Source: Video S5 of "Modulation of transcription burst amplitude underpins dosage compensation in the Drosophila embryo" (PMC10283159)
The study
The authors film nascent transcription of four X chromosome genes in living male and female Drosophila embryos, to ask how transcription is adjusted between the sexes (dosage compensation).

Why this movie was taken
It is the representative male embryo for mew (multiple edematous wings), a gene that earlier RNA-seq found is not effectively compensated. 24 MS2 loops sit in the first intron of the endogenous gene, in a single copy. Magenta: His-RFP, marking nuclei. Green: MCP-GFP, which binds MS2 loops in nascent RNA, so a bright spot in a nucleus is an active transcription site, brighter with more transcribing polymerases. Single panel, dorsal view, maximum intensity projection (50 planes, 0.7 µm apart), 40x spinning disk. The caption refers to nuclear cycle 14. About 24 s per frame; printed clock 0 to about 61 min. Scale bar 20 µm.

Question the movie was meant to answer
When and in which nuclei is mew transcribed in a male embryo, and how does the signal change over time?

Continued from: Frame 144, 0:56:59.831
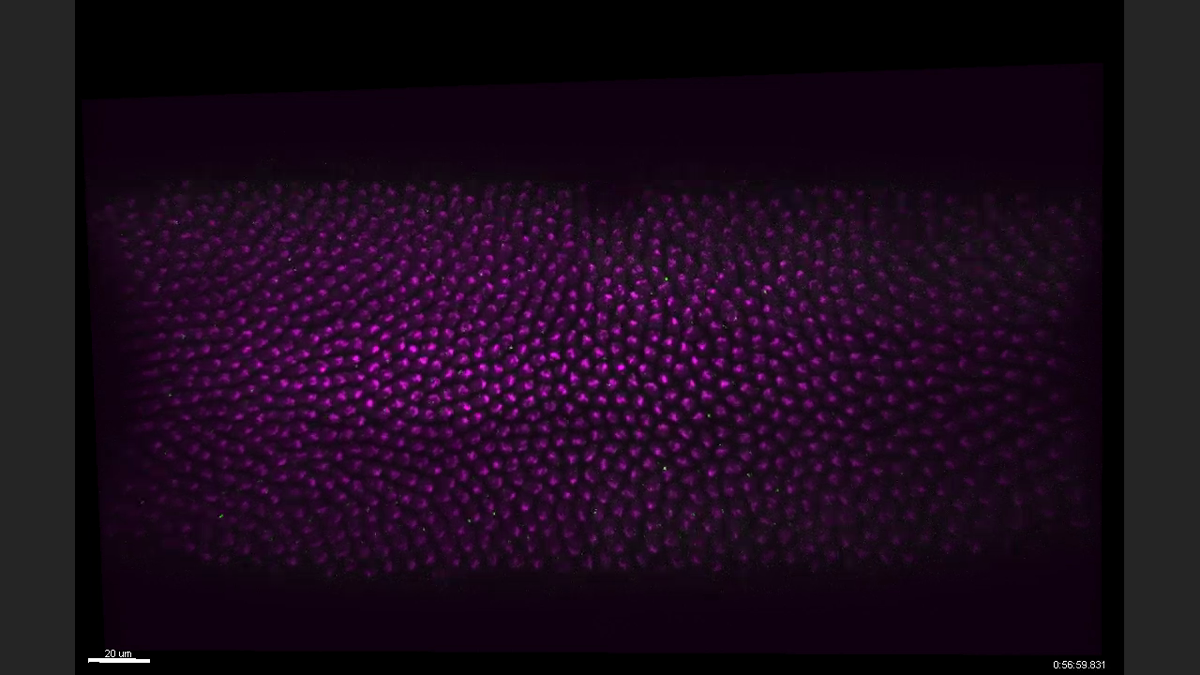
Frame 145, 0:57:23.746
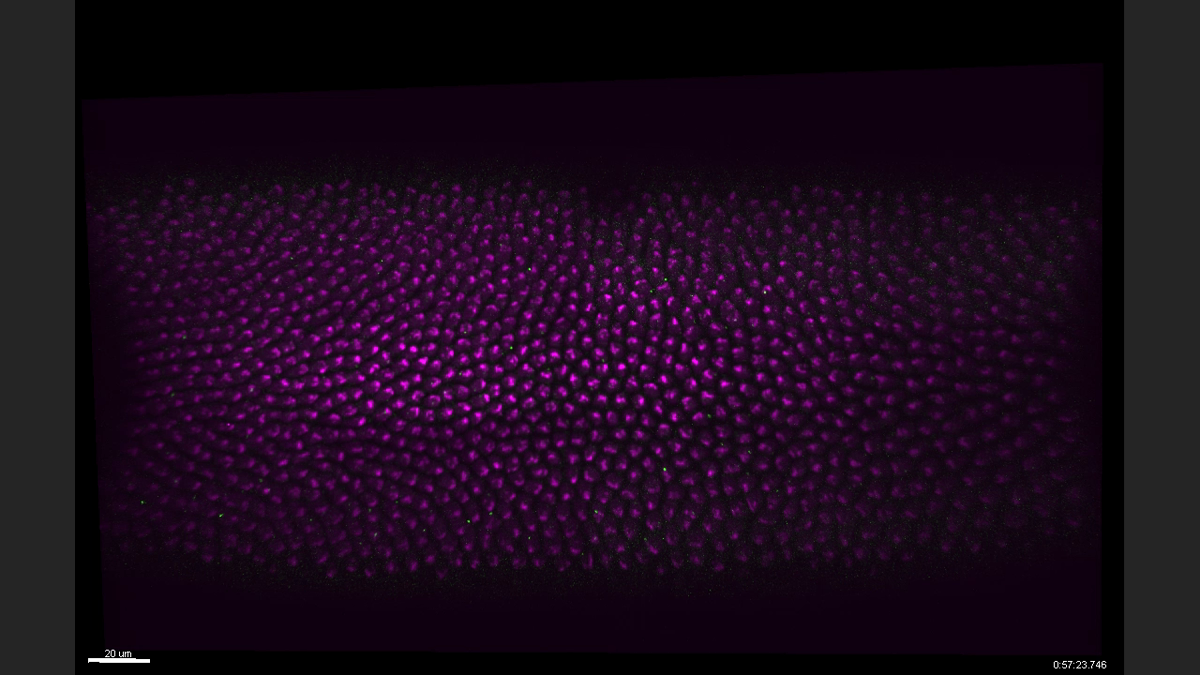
Mew transcription has not measurably changed over these 24 seconds: a sparse minority of nuclei stays active. MCP-GFP spots remain at the same loci beside the lateral notch, near the dorsal midline and at several sites on the opposite flank, so these genes still carry nascent intronic RNA. The retained midline spot again argues that dorsal promoters fire rarely rather than being shut off.

A clear spot appears on the notch-side flank where little was visible before, and one opposite-flank spot weakens, but one frame cannot separate promoter switching from flicker. The extra faint puncta arrive with the usual sharpening of His-RFP and grain, so they are not a burst. In this sharp view only about 8% of visible nuclei have a spot, half the share at the equally sharp 52:36, so the second bout of firing has genuinely subsided.

Many nuclei show an off-centre chromocentre against dimmer chromatin. That fits the polarized (Rabl) chromosome arrangement known from other work, with pericentromeric heterochromatin gathered at the apical pole [PMC8116211]. The notch does not visibly deepen, and no nuclei divide.

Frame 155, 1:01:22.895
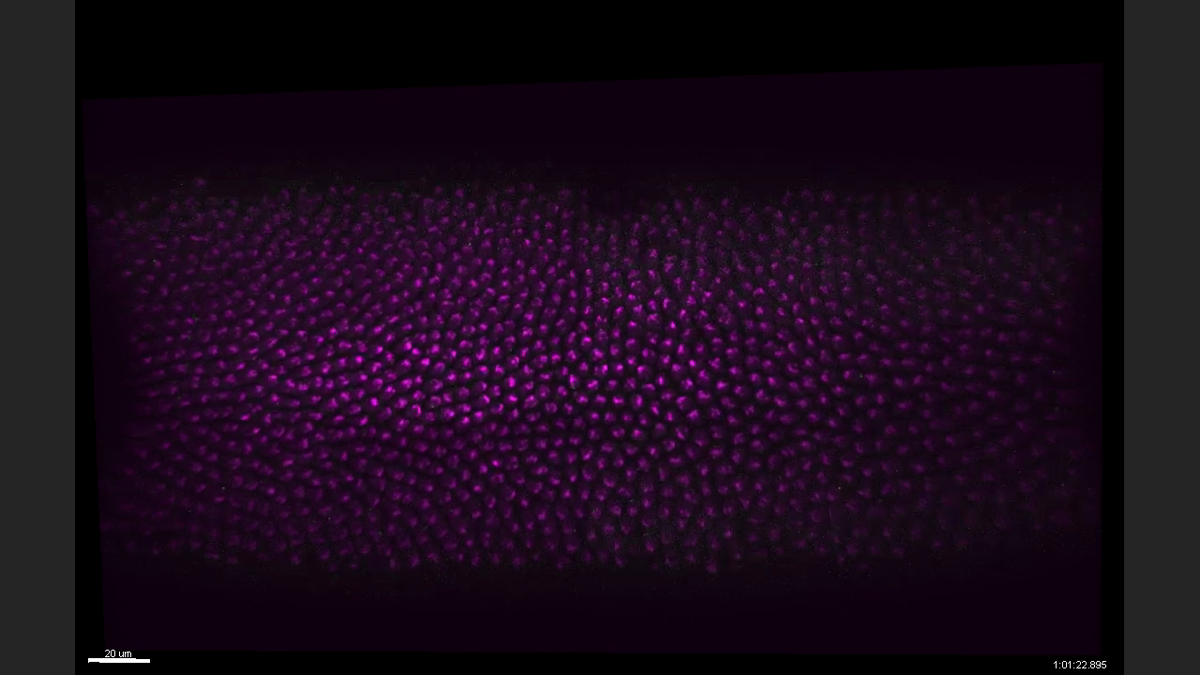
Mew transcription is probably winding down, and few nuclei still carry a detectable MCP-GFP spot. The loss is staggered: several sites beside the notch, on the opposite flank and near the dorsal midline remain at 58:11. The flank sites are mostly weak by about 59:23, and only scattered faint puncta remain at 1:01:22. Initiation is probably becoming too rare to replace intronic RNA cleared by splicing or release. Far fewer spots survive than at the similar image phase near 56:59. However, fine detail degrades more in these last two minutes than in any earlier cycle, so the fall to about 59:00 is well supported and the final near-silence is not.

Nuclei from both ends continue to move 2–4 µm toward the middle and crowd together, as expected just before gastrulation. The notch looks somewhat broader, but the same patch was already dim early in cycle 14 and no matching dip appears on the opposite flank. The cephalic furrow starts as paired lateral indentations [PMC12527948], so it is not established here. No nuclei divide, and chromocentres persist.

Overall, this male's single mew copy came on from about 15–16 minutes into the recording and fired in two bouts, peaking near 28 and 52 minutes with a lull near 38–43. Compensation cannot be judged without females.

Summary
This male embryo divides its shared-cytoplasm nuclei in a wave, then fires its single mew copy in two bouts during a long interphase. Nuclei at the ends lead mitosis, probably the thirteenth. Anaphase starts near 1:30 and finishes in an off-centre patch by about 4:00. His-RFP then spreads through swelling nuclei until about 8 minutes, and no nuclei divide afterwards, as expected of cycle 14. Bright chromatin foci, probably chromocentres, strengthen gradually between about 14 and 24 minutes.

MCP-GFP spots are absent at first, start one by one at about 15–16 minutes, and mark about 4% of visible nuclei at 19:08, 20% at 23:54 and 24% at 28:41. The share then falls to about 9% at 38:15 and 43:02, recovers to 16% at 52:36 and halves again by 57:23. Active nuclei mostly show one spot, fitting a single X. Many loci hold a spot for several minutes, then pause while others fire, so polymerase loading is probably intermittent. From about 43 minutes nuclei near both ends also converge on the middle by a few micrometres, the flow known to precede gastrulation [PMC1794437].

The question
The movie answers this well for timing. It shows mew beginning about 12–14 minutes after anaphase, in a scattered minority of nuclei that is densest in the middle of the field and sparse at both ends. The first bout includes the dorsal midline (28:41); the second favours the flanks (47:49, 52:36).

The comparisons use equally sharp frames, because image detail refreshes about every 4:47 and fades in between. The last two minutes are degraded more than usual, so near-silence at 1:01:22 is likely but unproven. Percentages are lower limits, since weak spots are missed. Ventral nuclei are out of view, single-spot brightness was not calibrated, and compensation needs matched females.

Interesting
First, mew rises, dips to about a third of its peak and rises again within one interphase. Bleaching is an unlikely cause, because the signal recovers. Another embryo in the set, whose gene and sex are not printed, also rises, dips and recovers slightly, which hints at a reproducible programme. Different nuclei are lit in the two bouts, so a change of enhancer or activator is possible. Live imaging with individual enhancers deleted would test this.

Second, the dorsal midline goes from one of the most active places at 28:41 to about half the flank rate at 47:49–52:36, although His-RFP is brightest there. Dorsoventral cues that build up late, such as Dpp signalling, may lower firing frequency dorsally. I am fairly sure of the shift and unsure of the cause. Repeating in embryos with altered Dorsal or Dpp would test it.

Third, the ends of the field divide first yet fire mew least, and neighbours differ. Activator supply plus chance promoter firing may set timing, rather than time since mitosis. My confidence is moderate, because signals are dimmer at the ends. Aligning each nucleus's first spot to its own anaphase would test this.

